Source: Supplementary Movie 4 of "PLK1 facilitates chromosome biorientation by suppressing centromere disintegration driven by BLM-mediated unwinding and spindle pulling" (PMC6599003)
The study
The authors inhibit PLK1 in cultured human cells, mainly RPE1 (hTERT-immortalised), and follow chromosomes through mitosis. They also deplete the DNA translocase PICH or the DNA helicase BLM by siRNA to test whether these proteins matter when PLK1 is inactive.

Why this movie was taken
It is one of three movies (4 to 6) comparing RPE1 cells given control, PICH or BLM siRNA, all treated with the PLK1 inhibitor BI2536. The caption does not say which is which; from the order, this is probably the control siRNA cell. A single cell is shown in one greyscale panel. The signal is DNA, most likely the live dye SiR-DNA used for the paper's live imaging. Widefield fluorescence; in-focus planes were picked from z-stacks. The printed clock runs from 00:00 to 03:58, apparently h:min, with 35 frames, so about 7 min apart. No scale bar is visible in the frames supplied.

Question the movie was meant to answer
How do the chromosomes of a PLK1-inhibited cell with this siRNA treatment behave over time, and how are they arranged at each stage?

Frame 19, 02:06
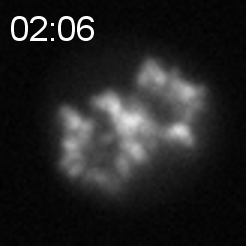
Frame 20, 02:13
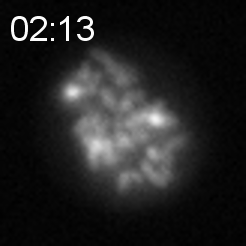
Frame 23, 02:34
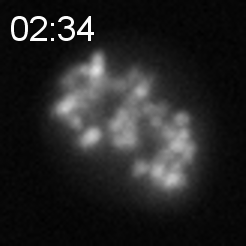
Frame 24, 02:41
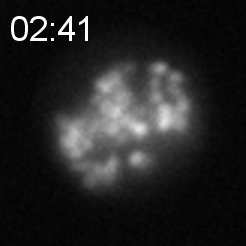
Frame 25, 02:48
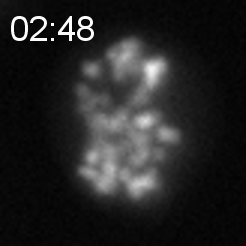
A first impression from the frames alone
A residual equatorial population persists for almost two hours after the plate collapses. Seen: after the rapid loss up to 02:06, the equatorial zone holds roughly a quarter to a third of visible DNA whenever the axis can be read, through 03:58. Loss therefore seems to slow sharply instead of emptying the equator. Inference: three possibilities are a resistant subset of chromosomes, perhaps with different centromere size or sequence; a steady state of loss and return; or DNA without a working centromere, such as separated arms, held at the equator by polar ejection forces. The last would mean the late band is not made of bioriented chromosomes. Tilted polar shells meeting at the waist could also supply some of the signal.

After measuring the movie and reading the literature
DNA stays mid-spindle after the plate falls apart
After the row of chromosomes in this one drug-treated cell breaks up, some DNA can still be seen between the two spindle ends about 70 minutes later, but it could simply be the waist of the figure-8 shape the authors already describe, and this movie cannot show whether it is a special set of stay-behind chromosomes.

When PLK1 is blocked, RPE1 chromosomes line up and then leave the plate. The first reader saw a quarter to a third of the DNA stay at the equator for almost two hours afterwards and asked whether those chromosomes are special.

What could not be tested comes first. Movie 4 has no centromere or pole marker and no z-stack, so whether the late DNA is a separate population cannot be decided in it. The one test available went against needing such a population: two touching hollow shells with no plate give three bands in 96% of runs, with a median middle share of 0.42.

The fast loss is real in this one cell: the middle band falls from 0.71 of visible DNA at 01:38 to 0.41 at 01:59. It is then 0.40, 0.40, 0.37 and 0.29 in 4 of 17 late frames (02:06 to 03:16). In the other 13 the cell rolls or blurs and no band can be drawn, and the method also misses a plain plate in frame 14, so a missing band says nothing. The last frames are two rings sharing a wall. Persistence is therefore supported to 03:16, about 70 minutes, and not to 03:58.

The simulation is not final. With distal caps instead of full shells the waist would be nearly empty (0.08), and caps plus a third of the DNA at the equator fit as well (0.39). Its valleys are also deeper than the real ones. Shell walls are sufficient, not proven.

Movie 3 pushes the other way. In one cell a separate row persists in 14 of 14 frames from 01:00 to 03:10 and carries GFP-PLK1 foci and short streaks. Its axis was chosen to maximise the valleys and the no-plate null was not run on it. The foci may mark broken centromeres and do not prove biorientation. In Movie 1, three cells followed by eye show a middle bar in some frames, but one looks like an empty ring in others. The ProTAME-only cell keeps its plate.

The paper narrows the choices. Broken arms keep centromere DNA in 99.6% of cases, against DNA without any centromere. About a fifth of centromeres keep both kinetochores, and several short chromosomes split least. A resistant subset is thus possible, but nothing ties it to the equator.

The state is the authors' 'Fig-8' collapse. They did not measure the waist, and declined to count Fig-8 against polo. Literature was checked mostly by abstract, and the 2025 paper only by keyword.

Verdict: mid-zone DNA is real and already pictured; the slowing is seen in few frames; a distinct resistant population is undecided. Stacks with CENPA and pole markers would settle it.

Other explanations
All untested in Movie 4; several can act together.
(1) Resistant subset. For: Fig. 3d, dislocation about 10-15% on several small chromosomes and up to about 60% on long ones, R2 0.59; about 20% of centromeres keep two CENPA foci after collapse. Against: no chromosome identity or position is recorded; match to the band is only numerical; needs chromosome paint. 0.3 as a contributor.
(2) Steady loss and return. For: unstable kinetochore attachment without PLK1 (established). Untested: bodies cannot be tracked at 7 min with tumbling; needs photo-marking. Movie 3's share goes both down and up (0.38 at 02:00, 0.62 at 03:10), which fits exchange or axis error equally. 0.3.
(3) DNA with no centromere held by polar ejection. Against the simple form: 99.6% of 524 broken arms carry centromere FISH signal; Movie 3's row carries GFP-PLK1 foci. Arms with centromere DNA but no working kinetochore stay open: roughly a tenth of centromeres lack CENPA or NUF2 foci (read from Fig. 5d). GFP-PLK1 also marks broken threads, so foci do not prove biorientation. Needs KID/KIF4A depletion. 0.2.
(4) Shell projection as the only cause of the late frames. For: a check. Against: Movie 3 row, frames 18-23. 0.4.
(5) Cohesion fatigue. Against: 0/90 spreads with sister separation, though not timed to late arrest; authors concede fatigue can resemble Fig-8. 0.1.

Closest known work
Nearest paper opened: PMC6599003 (source). Same: Fig-8 state with a filled waist, and collapse lasting for hours. Left over here: only a rough time course of the waist in one cell, 4 readable late frames, no mechanism.
PMC12373852 (2025, centromere protection; opened by keyword search only, no match for equator, collapse, Fig-8, misalign; not read in full, so a relevant passage may have been missed).
Not opened, opening lines only: PMC6816413 (the authors' commentary); PMC3149067 (uncoordinated cohesion loss scatters chromosomes from a held plate; similar staggered loss, different cause); PMC7803464 (astrin-kinastrin and PLK1 in plate maintenance).
No title or opening seen in four searches reports a timed equatorial plateau in PLK1-inhibited cells.

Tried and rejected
Central-third fraction as evidence: rejected, geometry alone gives it. Valley-bounded band as proof of a separate population: rejected by the no-plate simulation, though the method tracks the visible plate loss in frames 15-18. It fails on frame 14, where the plate is plain to see (depth 0; 0.21 with a hand-set axis), so a missing band in the 13 late frames is not evidence of an empty equator. Frames 24, 32 and 33: valleys too shallow. Movie 3: axis was chosen to maximise valley depth, which inflates it, the no-plate null was not run on that movie, frames 1-5 are unreliable and frame 4 is a detector failure. GFP-PLK1 foci counts vary with noise (14 to over 200 per frame) and are used only qualitatively. Absolute DNA over time: rejected, total signal rises.

